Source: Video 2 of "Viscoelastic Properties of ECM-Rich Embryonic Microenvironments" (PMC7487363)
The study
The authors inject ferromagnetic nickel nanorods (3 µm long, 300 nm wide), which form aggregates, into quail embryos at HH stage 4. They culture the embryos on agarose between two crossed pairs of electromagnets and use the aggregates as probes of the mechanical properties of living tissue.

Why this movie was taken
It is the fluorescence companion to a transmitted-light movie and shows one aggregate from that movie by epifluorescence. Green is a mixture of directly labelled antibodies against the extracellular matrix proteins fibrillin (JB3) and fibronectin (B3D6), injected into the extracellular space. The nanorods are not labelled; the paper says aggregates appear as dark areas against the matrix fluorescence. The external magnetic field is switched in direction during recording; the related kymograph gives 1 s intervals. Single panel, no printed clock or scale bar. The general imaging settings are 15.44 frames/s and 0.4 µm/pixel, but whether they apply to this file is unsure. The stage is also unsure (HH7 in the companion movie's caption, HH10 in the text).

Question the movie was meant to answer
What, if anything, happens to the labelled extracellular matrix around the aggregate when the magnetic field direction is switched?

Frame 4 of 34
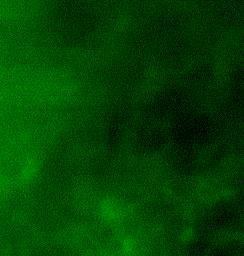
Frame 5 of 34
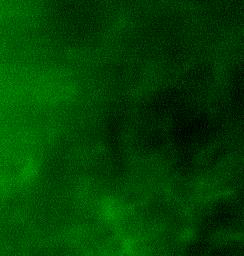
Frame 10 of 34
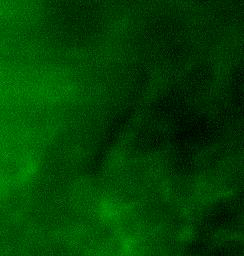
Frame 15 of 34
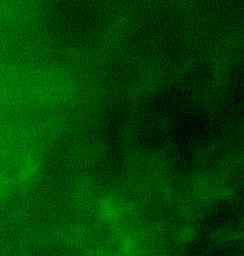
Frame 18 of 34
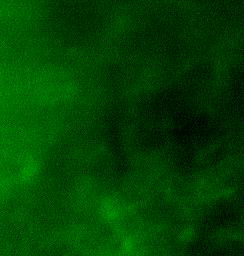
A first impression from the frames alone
Matrix turns with the aggregate as a shallow, reversible vortex, but by only a few degrees. Seen: on each of three outward and two full return swings, JB3/B3D6 patches the metal never crosses turn in the same sense as the aggregate, then reverse with it. By my earlier measurements this is about 3 degrees near the tips between the driven states, against about 40 degrees for the aggregate, and less farther out. Inference: the matrix is mechanically linked to the probe, but most of the rotation is lost close to the metal. That could mean a soft or weakly attached layer there, ordinary near-field elastic decay, or labelled matrix lying at another depth. Established: fibronectin matrix and cells are linked through integrins, so displacement can pass through both. This directly answers the movie's question.

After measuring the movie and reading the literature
Embryo matrix turns slightly with a magnetic probe
When one tiny magnetic rod cluster in a quail embryo is swung about 38 degrees, the labelled matrix around it turns the same way by about one degree at its tips and turns back, as the source paper already reported in outline.

The question was whether labelled fibrillin/fibronectin follows a magnetic aggregate when the field turns. In this one aggregate it does. Three tests that a mechanistic claim would need could not be run: optical sections, simultaneous recording of tissue and matrix, and a slip-model fit next to the metal. The cause of the small angle is therefore inferred.

The aggregate swings about 38 degrees. Matrix the metal never crosses turns in the same sense on 6 of 6 swings in each of four rings. Each driven reversal turns it about 2.4 degrees beside the rod, 1.1-1.3 at the tips and 0.4-0.5 farther out; null spread is 0.03-0.12 degrees beyond 45 pixels. A static matrix under a moving synthetic shadow gives essentially no rotation beyond 50 pixels, while imposed rotations are recovered. Inside 50 pixels the shadow can imitate rotation. The first reader's 3 degrees near the tips is too high. Recovery is close but not exact: beside the rod the final rest differs from the first by 0.7 degrees. Small off-centre discs give scattered spins, so the vortex holds as a ring average only.

Movie 1 shows the same aggregate in transmitted light. Tissue turns 2.2 degrees at the tips and fades outward. Two of two aggregates there turn their surroundings, and six of six aggregate-free places stay still.

Must there be a weak layer at the metal? For tissue, no: a thin rod bonded to a uniform elastic solid predicts 2-5 degrees at the tips, and tissue sits at the low end. For fluorescent matrix the in-plane model fails; the data lie below it and are approached only 40-60 pixels off-plane. Tissue flow predicts the fluorescence change with a coefficient of 0.68. That figure varies from 0.62 to 0.81 by sector and 0.39 close in, and its self-check is not exactly 1. A simulated static layer over a moving one reproduces 0.6-0.7, and Figure 2D shows two labelled sheets. Ordinary decay plus widefield haze is thus sufficient (about 70%), with partial slip still open. Mechanical linkage is supported; integrins were not tested.

The paper already states that ECM rotates with the probe, shows it in Movie 2 and Figure 3C, and plots tissue rotation in Figure 4B. Figure 1 and the supplement add no ECM data. What remains is numerical detail: a radial profile, and a hint that 'similar in magnitude' holds only to about a third.

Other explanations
1. Soft, damaged or slipping layer at the metal. For: matrix angles lie below the in-plane bonded model, and tissue is at its low end. Against: off-plane label or haze gives the same deficit, and the decisive zone inside 50 px is corrupted by the shadow. About 25% as an important contributor.

2. Matrix at another depth, or static haze. For: Figure 2D shows two labelled sheets with the aggregate beside one; a simulated static layer reproduces a 0.6-0.7 reading. Against: coefficients by spatial scale, 0.58-0.78, show no clean trend, and it cannot explain the small tissue angle in Movie 1. About 60% as cause of the ECM shortfall.

3. Moving-shadow artefact. Rejected beyond 50 px; live inside.

4. Drift, focus or whole-frame shift. Rejected: shifts at most 0.16 px, rotation follows the probe, aggregate-free places in Movie 1 still.

5. True ECM lag behind cells. About 5-8%; separate recordings with different drive timing cannot show it.

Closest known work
- PMC7487363 (source, opened in full): nearest. Same movie and same claim that ECM turns with the probe. Left as new: only the radial profile, the per-swing count and the 0.68 ECM/tissue coefficient.
- PMC8076128 (opened, passages): magnetic microprobes in collagen; stiffness from probe displacement. In vitro, and no rotating-probe matrix field in the passages read.
- PMC4728338 (opened, passages): rotating magnetic wires in cytoplasm. Intracellular; no surrounding-material field in the passages read.
- PMC3365023 (opened, passages): JB3/B3D6 matrix texture in avian embryos; no imposed force.
- PMC2483714 (search opening only, not opened): rotating needle winds collagen gel; many turns, in vitro.

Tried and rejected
- Rotation inside 35 px (about 6-11 deg) as proof of strong local coupling: a blurred moving shadow fakes up to 5 deg.
- Bonded in-plane elastic rod as a full account of the fluorescence: fails, data below it.
- Drift or focus: rejected.
- Misregistration between movies as cause of the low ratio: +/-5 px changes 0.68 to 0.66-0.67.
- The ratio is not precise. It is 0.39 at 18-50 px, 0.64-0.74 in outer rings and 0.62-0.81 by sector; the tissue self-check gives 1.04-1.26 instead of 1; label-shuffle sd is 0.18.
- Static layer tested by spatial scale: no clean trend, undecided.
- Local vorticity map in Movie 2: too scattered to use.
- ECM lag: frame timing of the files is too uncertain to estimate it. Creep within a hold appears in both movies.
- Seven searches found no other measured ECM rotation field around a rotating probe in an embryo.

